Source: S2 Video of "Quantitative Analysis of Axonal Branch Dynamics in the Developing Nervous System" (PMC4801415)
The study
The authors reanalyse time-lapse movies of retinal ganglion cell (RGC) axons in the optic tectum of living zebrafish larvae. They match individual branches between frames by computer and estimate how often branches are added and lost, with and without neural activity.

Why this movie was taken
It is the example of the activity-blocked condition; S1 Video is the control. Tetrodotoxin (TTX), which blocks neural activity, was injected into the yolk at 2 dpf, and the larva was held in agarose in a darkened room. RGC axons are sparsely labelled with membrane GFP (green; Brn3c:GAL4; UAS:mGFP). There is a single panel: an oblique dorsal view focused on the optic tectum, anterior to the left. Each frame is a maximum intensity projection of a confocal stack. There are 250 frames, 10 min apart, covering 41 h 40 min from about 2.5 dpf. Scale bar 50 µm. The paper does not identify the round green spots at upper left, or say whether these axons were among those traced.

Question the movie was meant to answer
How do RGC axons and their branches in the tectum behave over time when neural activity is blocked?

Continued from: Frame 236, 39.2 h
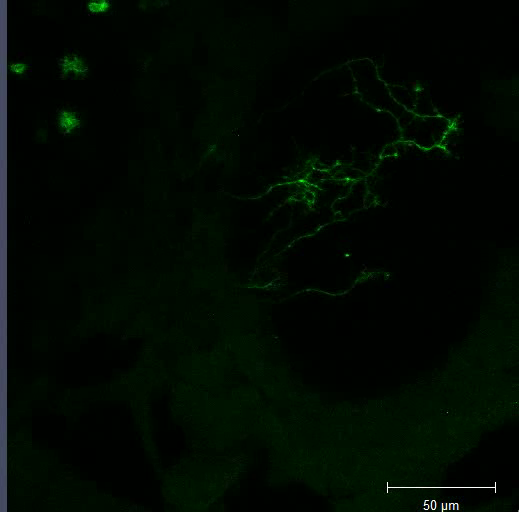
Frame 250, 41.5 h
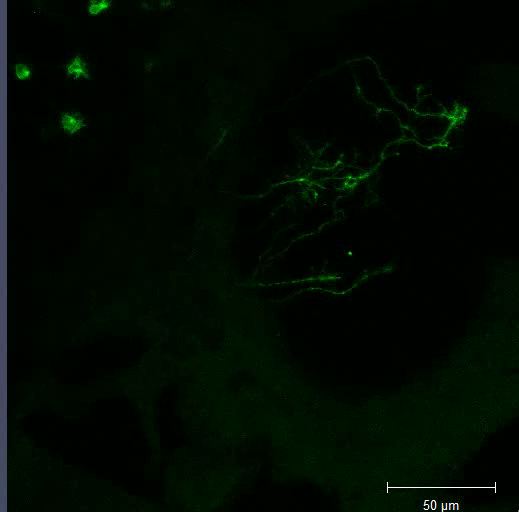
A second newcomer is now doing the pathfinding while the first one stalls. The splayed end at the entry becomes a compact, elongated growth cone by 40.0 h and advances about 26 µm overall (roughly 11 µm/h), laying down a straight shaft and carrying short side filopodia from 41.2 h. The earlier newcomer gains only a micrometre or two beyond drift; its cone bristles at 40.0 h, then thins, so it has lost exploratory membrane without retracting.

In the established arbor, growth concentrates at two sites. Where the main axon's outer arm meets the dominant branch, the end thickens into a dense brush, and the loop persists, now for over five hours. From 40.3 h a new tuft opens at the crowded arbor's central bright point and condenses by 41.5 h. Meanwhile the posterior tuft fades and the lower feeding shaft dims and turns granular, which could be thinning, early breakdown or a shift in depth.

After 41 h under TTX, axons still enter, branch and prune; whether the rates differ needs the control.

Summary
Retinal ganglion cell axons grow into the tectum behind motile, actin-rich growth cones, then build arbors by producing many short processes and keeping few. With TTX present, the labelled axons did all of this. One growth cone turned and looped until about 5 h, and two axons then advanced at roughly 13 µm/h to 10.7 h. Their tips slowed to about 8 µm/h and then less after 11 h as branching increased, and by 20.7 h several overlapping arbors occupied the tectum. Many side processes were lost within one to three hours, while a few persisted.

From 21.3 h the leading part of the crowded arbor and its middle branch beaded, fragmented and largely cleared within about two hours, probably as one cell. Surviving axons had refilled much of that territory by 26.5 h. A feeding shaft near the entry failed at 33–35 h, and two newcomers then entered, the first at up to 18 µm/h, with a fainter third nearby. By 41.5 h the established arbor reached farther posteriorly and ended in a dense brush, though some of this shift was tissue drift.

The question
The movie answers the question partly. It shows that axons given TTX still enter, extend, branch, prune and restart growth for more than 41 h. The sparse axon at 0.0 h, the branched arbors at 15.8 and 20.7 h, the regrown arbor at 26.5 h, and the newcomers and brush at 41.5 h show this. Spiking therefore does not seem to be required for these behaviours, assuming the block held, which the movie does not test. The control movie shows the same repertoire: arrival, branching, pruning, late newcomers and fragmentation.

It cannot show whether branches are added or lost faster than normal, or whether arbor size or targeting is altered. One larva per condition, with different labelling and magnification, gives no rates; that needs tracked branches from several larvae. Overlapping axons, projection and 10-min sampling also hide short-lived or superimposed processes.

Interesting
1. Whole stretches of axon beaded and fragmented (17.7, 21.3–24.2 and 33–35 h) while neighbours grew. The control axons also bead and fragment, at about 9–10 h and 16–18 h, so TTX is not needed for it. Developmental RGC death, local degeneration or light damage remain possible. I am confident of the fragmentation, not its cause. Clearance was uneven: one bead shed by 17.7 h was still there at the end. Imaging the parent somata, lowering the light dose, and expressing Wld^S, which delays degeneration of zebrafish trigeminal axons [PMC3780720], with and without TTX, would separate these.

2. Two arms of the main axon met the dominant branch by 36.3 h, and the loop lasted over five hours, unlike earlier brief encounters. Adhesion or fasciculation could stabilise such meetings, but contact is unproven and my confidence is low to moderate. Two-colour labelling of single axons, high-resolution stacks and a synaptic marker would test it.

3. The unidentified anterior cells came and went. Two bright cells vanished by 24.2 h, and a fainter pair condensed and vanished by 27.5 h, as dying cells would; other, spikier cells then appeared and became more numerous by 41.5 h. The later ones could be phagocytes carrying GFP debris or cells expressing the transgene, since a brn3c driver also labels hair cells [PMC6145912]. I am fairly sure they are cells, unsure of their type. A microglia/macrophage reporter such as mpeg1 and a death marker would help, as would blocking microglial development and timing debris clearance.

